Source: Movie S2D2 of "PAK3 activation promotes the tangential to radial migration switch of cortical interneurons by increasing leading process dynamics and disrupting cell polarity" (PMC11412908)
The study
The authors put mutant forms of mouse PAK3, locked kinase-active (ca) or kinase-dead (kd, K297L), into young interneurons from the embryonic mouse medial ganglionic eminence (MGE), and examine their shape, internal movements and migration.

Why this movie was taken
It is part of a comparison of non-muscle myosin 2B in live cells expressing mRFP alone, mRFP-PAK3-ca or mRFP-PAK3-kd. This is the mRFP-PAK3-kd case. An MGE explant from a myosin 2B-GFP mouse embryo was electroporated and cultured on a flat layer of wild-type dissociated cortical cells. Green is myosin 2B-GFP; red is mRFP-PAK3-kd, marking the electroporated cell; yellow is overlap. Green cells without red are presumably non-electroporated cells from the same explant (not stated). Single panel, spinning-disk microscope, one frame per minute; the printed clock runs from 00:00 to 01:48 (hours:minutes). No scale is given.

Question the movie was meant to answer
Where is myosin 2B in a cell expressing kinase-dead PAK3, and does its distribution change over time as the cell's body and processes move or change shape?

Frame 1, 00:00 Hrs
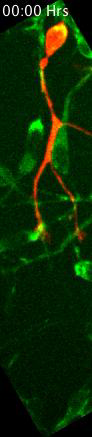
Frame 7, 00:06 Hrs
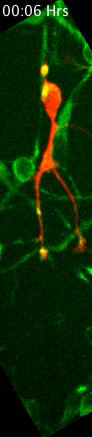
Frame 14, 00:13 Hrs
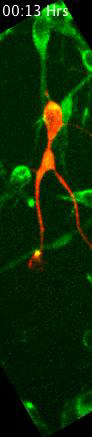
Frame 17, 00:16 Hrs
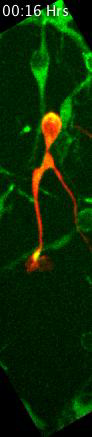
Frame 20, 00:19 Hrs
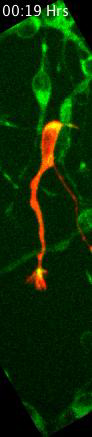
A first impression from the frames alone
Branch points stay fixed on the substrate, and the nucleus passes through them so that each becomes a rear anchor. Seen: the early side-branch node (00:00) lies at about the same place as the stuck rear tip at 00:19-00:22 and the myosin 2B bead at 00:24-00:29. The first fork stays nearly in place from 00:00; after the soma passes, a three-way junction of tail and rival branch sits there at 00:37-00:49, even through the 00:42 jump. The second fork, nearly fixed from 00:37 to about 01:04 and shifting only slightly later, lies close to the rear taper and branch remnant at 01:38-01:41. Inference: forks may mark durable adhesions that change role from branching site in front to tether behind, which would explain why some jumps are slow and why losing branches end up on the tail. Adhesion at branch points is plausible from general knowledge, but it is not labelled here.

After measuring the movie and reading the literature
Neuron forks stay put; not all become tethers
In one crawling young neuron the forks of its front process stay almost still while the cell body slides past, and branches that have not withdrawn end up on the tail, but one of its four branch points left no tail mark and whether any fork is truly an anchor could not be tested.

The decisive tests for an anchor cannot be run on these movies: there is no adhesion label, no ablation, and no trackable unbranched mark on the tail. What follows is about positions and timing in three cells.

A migrating interneuron extends a branching front process, and its nucleus jumps along one branch while the others withdraw. The first reader proposed that each fork stays attached and becomes a rear anchor.

In this PAK3-kd cell, one of four branch points fits closely: the first fork sits at y 161.6 before the soma arrives and its tail vertex at y 163.5 afterwards, while the soma advances 309 px. Node 1 agrees only to about a soma length. The second fork moves from 351 to 357, and its stub lies at 371-372. A fourth branch near y 320 vanished before the soma came and left nothing lasting. So 'each becomes an anchor' is wrong as stated. Some of the red fork behind the soma late in the movie is probably another cell.

Ahead of the soma, an unbranched swelling is as still as the forks (y 233-238, 16 frames). This is one swelling, but it shows that stillness alone need not mean a special attachment.

Across the kd, control and PAK3-ca cells, a branch still present when the soma passed left a vertex or stub in 4 of 4 events, and a branch already lost or nearly lost left no vertex in 4 of 4. Part of this is true by definition. It also does not settle anchoring, because in 2 of those 4 lost-branch events the rear still rested near the old fork: the control tail tip at y 162-171 near a fork at about 150-162, and the PAK3-ca soma rear at y 158-162 by a fork at 157. Those speak for a lasting local contact and I cannot exclude it.

Release timing is mixed. At kd fork 1 the tail let go one to two minutes after its branch withdrew; in the control the tail outlasted its arm by about ten minutes. Tethering did not visibly slow the jump: the 39 px step happened with the fork 1 vertex attached.

The paper reports splitting and elimination of losing branches. Its figures and legends that I could open do not measure forks behind the nucleus; the S2D2 image was unavailable. I judge it a new instance of familiar branch-and-retract behaviour, with fork-specific anchoring left open.

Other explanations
1. Durable fork-specific adhesion becoming a tether (first reader). For: fork 1 stays until its branch has gone; the rear rests near 2 of 4 forks whose branch was lost. Against: kd side branch at y about 320 leaves nothing; the second PAK3-ca fork leaves nothing; fork 2 and the 2E upper fork slip 14-20 px; the swelling is as still as a fork ahead of the soma. No chance level was computed for rear rests near forks. About 0.2; cannot be excluded.
2. Contacts with neighbours set the sites. For: green processes cross node 1 and the PAK3-ca upper fork lies on a green fibre. Substrate cells are unlabelled, so untested. About 0.3 as a contributor, overlapping with the others.
3. Drift or splicing. Drift is small and no duplicate frames were found; frames 73, 75, 82, 101 have an abnormal red channel and were excluded. Under 0.03 for fork 1.
4. PAK3-kd-specific. A control cell shows it too, 1 of 1 with a retained branch. Under 0.1.
5. Tethers make jumps slow. The 39 px step at frames 42-43 came with the fork 1 vertex attached; steps at 61-63, after that tail had gone, were 25 px. One tethered event of this kind, so it speaks against a general slowing without settling it.

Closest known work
Nearest: PMC11412908 (source, opened by passages): splitting, collapse and elimination of the losing branch in the same cells. Left as new: fork positions before and after soma passage, and the branch remaining on the tail.
- PMC7642122 (opened by passages): growth-cone splits and side-branch frequency and duration, trailing processes in interneurons; forks behind the nucleus not tracked in the passages read.
- PMC4396449 (review, opened by passages): branch stabilisation, swelling, nucleokinesis, tail retraction; branch points as tethers not discussed there.
- PMC4522564 (opened by passages): forces anchored on adhesion sites, then tail retraction; not about forks.
Martini 2009, Bellion 2005 and Yanagida 2012 are cited by these papers and were not opened, so they may already show it.

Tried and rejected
- Automatic rear-tip tracking: unreliable in faint kd tails, after frame 74 in kd, and in noisy 2E. A smoothed 2E rerun is usable for frames 50-77 but jumps at 49, 78-80 and 85-89.
- My first claim that all lost-branch forks leave the rear free: rejected by checks (2 of 4 have a rear rest nearby).
- 'Every fork becomes an anchor': rejected, 1 of 4 in this cell leaves none.
- Tether slows jumps: not supported.
- Whole rear fork at 01:38-01:41 as fork 2 remnant: rejected, another red process overlies it.
- A plotting call failed and was rerun.

